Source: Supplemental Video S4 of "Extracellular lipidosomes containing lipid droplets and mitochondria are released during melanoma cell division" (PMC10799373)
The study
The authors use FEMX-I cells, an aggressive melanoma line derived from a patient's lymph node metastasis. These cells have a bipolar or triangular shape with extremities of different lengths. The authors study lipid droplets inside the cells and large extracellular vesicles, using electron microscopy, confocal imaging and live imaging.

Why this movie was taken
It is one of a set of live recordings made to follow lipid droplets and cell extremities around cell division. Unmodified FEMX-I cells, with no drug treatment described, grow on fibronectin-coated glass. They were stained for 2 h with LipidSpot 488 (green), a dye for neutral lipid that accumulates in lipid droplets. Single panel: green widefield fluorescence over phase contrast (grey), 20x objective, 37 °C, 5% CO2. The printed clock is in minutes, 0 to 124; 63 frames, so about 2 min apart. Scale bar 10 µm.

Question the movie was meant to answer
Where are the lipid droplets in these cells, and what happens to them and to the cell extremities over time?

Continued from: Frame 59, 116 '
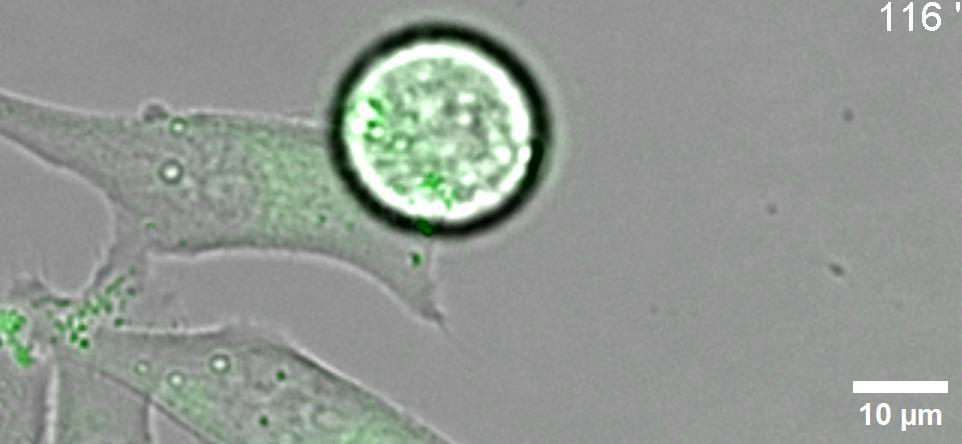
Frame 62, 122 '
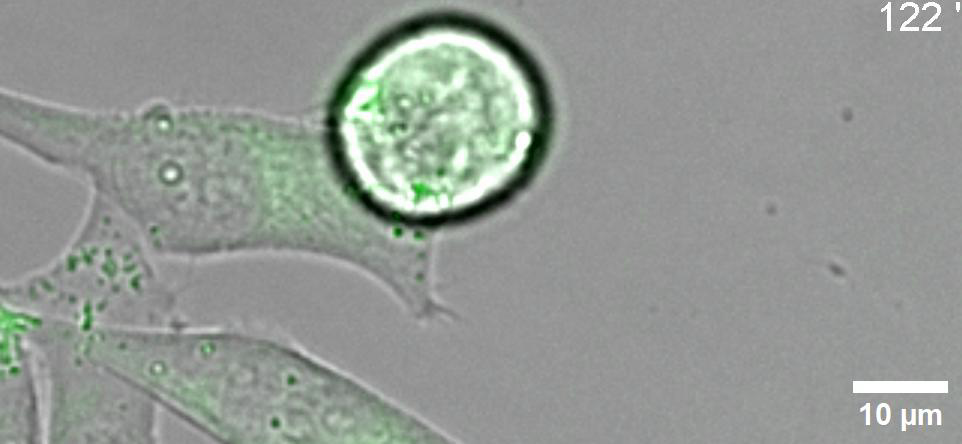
The rounded cell is still without a furrow, but its shape begins to change. It is almost circular at 120 min; at 122 min it is slightly oval, its long axis about 10% longer than the short one, the clearest departure since it became spherical. This could be the first sign of anaphase elongation, or a passing distortion, as it rests on one frame and no separated chromosomes are resolved. About 55 min have passed since its nucleoli became unrecognisable, within the range of two other recordings of these cells, so checkpoint delay or light stress need not be invoked. Its upper store stays at the margin and the lower droplets crowd against the lower edge, so lipid remains unevenly placed.

The droplet-rich process beside the upper neighbour spreads rapidly at 118-120 min, probably by actin-driven protrusion. Its ruffled edge advances roughly 9 µm and by 122 min a thin sheet fills the gap between cells. Its droplets fan out from a compact band into the sheet, carried by cytoplasm or transported; transfer between cells is not shown.

The neighbour redistributes several droplets between the rounded cell's rim and its own corner, where short projections form. Their mobility favours neighbour cargo over a stationary remnant.

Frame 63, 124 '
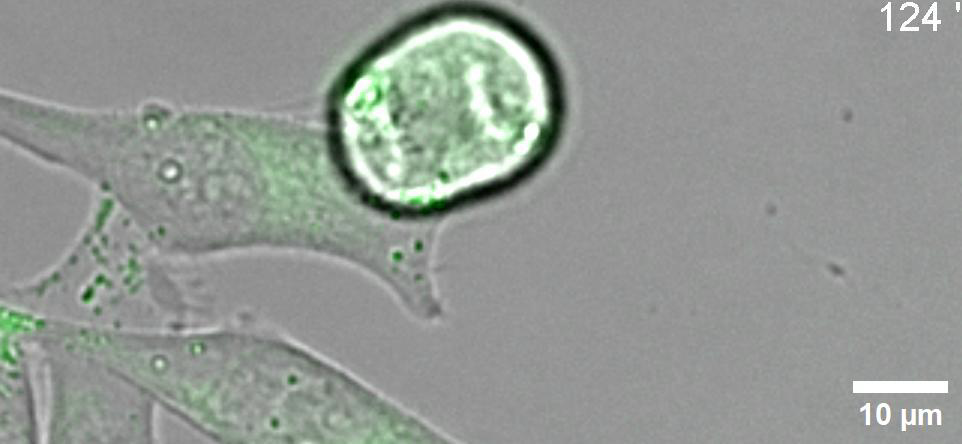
The rounded cell appears to enter anaphase, the strongest evidence so far that it is in mitosis. Its mottled interior resolves into two opposing bright bands about 10 µm apart, with a more uniform zone between, as expected when sister chromatids move apart and leave a spindle midzone. The bands are probably the chromosome masses themselves: in another recording of these cells, equally bright bands appear within one 2-min interval and end up one in each daughter. The cell also elongates further along the axis it began to take at 122 min, to about 1.2 times its width, and flattens on the two flanks between the bands, probably the start of equatorial contraction. Chromatid separation may therefore have begun shortly before this frame. No deep furrow or separated daughters are visible. The rounded phase since nucleolar loss lasted about 57 min, ordinary for this line rather than an arrest.

Lipid stays uneven: the former upper store lies beside one band, the lower droplets stay near the margin on that side or toward the equator, and weaker signal marks the opposite edge. Unequal inheritance is plausible, but unseen. In the neighbour, droplets move about 1-3 µm from the rim into its corner, confirming continued interphase mobility.

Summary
FEMX-I cells keep neutral lipid in mobile droplets held in separate places, beside the nucleus and in their extremities. From 0 to 36 min the spread central cell holds its long process's tip in place, while droplets there separate and regroup without visible bulk exchange with the body. The cell then contracts (from about 40 min) and rounds (by 54 min), probably through cortical actomyosin tension, while its upper neighbour migrates about 12 µm into the vacated space (46-78 min). As its processes thin, their lipid condenses into globules (54-62 min), and nucleolus-like bodies become unrecognisable by 68 min.

The lipid-laden ends move inward one after another: the short process's knob from 54 min, the upper pack from about 56 min and the long process's globule from about 68 min, all fastest at 70-74 min or later. The long process shortens at its base and its globule reaches the cell margin at 86-88 min. Retrieved stores stay near opposite edges; the upper one spreads partly inward at 112-114 min. The cell becomes oval at 122 min, and opposing bands with further elongation at 124 min suggest early anaphase, about 57 min after nucleolar loss. Two other recordings of these cells take roughly 40 and 60 min, so no delay is implied. Chromosomes were unlabelled and no division is completed. Neighbours keep moving droplets and remodelling their margins.

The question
Partly answered. The droplets lie beside the nucleus and concentrate at or near the ends of processes (0 min). As the cell rounds, the processes thin and are drawn in with their lipid, rather than visibly emptying beforehand or shedding their main stores (54, 78 and 86-88 min). This outcome is not fixed: in another recording of these cells, a similar globule separates from a thinned process during rounding and stays outside. Retrieved lipid remains mostly peripheral, while central droplets stay to one side and later crowd the lower margin (100 and 124 min). The long process gives the clearest evidence; the other two are harder to assign because they meet neighbours. The movie does not show how lipid first reached the tips, whether the contents fully merge, how daughters inherit it or whether extremities regrow.

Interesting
1. The long process gathers its lipid into a globule (54-60 min), and globule and bead then move inward at similar spacing (68-84 min). This suggests tension-driven pearling and shaft resorption more than motor transport; moderate confidence. Membrane and microtubule markers, with acute myosin II, dynein or microtubule inhibition, could separate these.

2. Lipid remains uneven as anaphase apparently begins (124 min), so daughters could inherit different energy stores. The asymmetry is clear in this focal plane, but unequal inheritance is a guess. Three-dimensional imaging with a DNA marker, followed through cytokinesis, could measure it.

3. The outer retraction fibre separates from the retreating globule, collapses into a compact spot some 7-8 µm short of the old tip, and stays there without detectable LipidSpot signal (76-82 and 124 min). The cell may recover lipid but abandon adhesive membrane; moderate confidence, since the spot's origin in the fibre is visible and small specks also remain after retraction in another recording. Membrane and integrin labelling with correlative electron microscopy could identify it, and watching the daughters could show whether they respread along it.

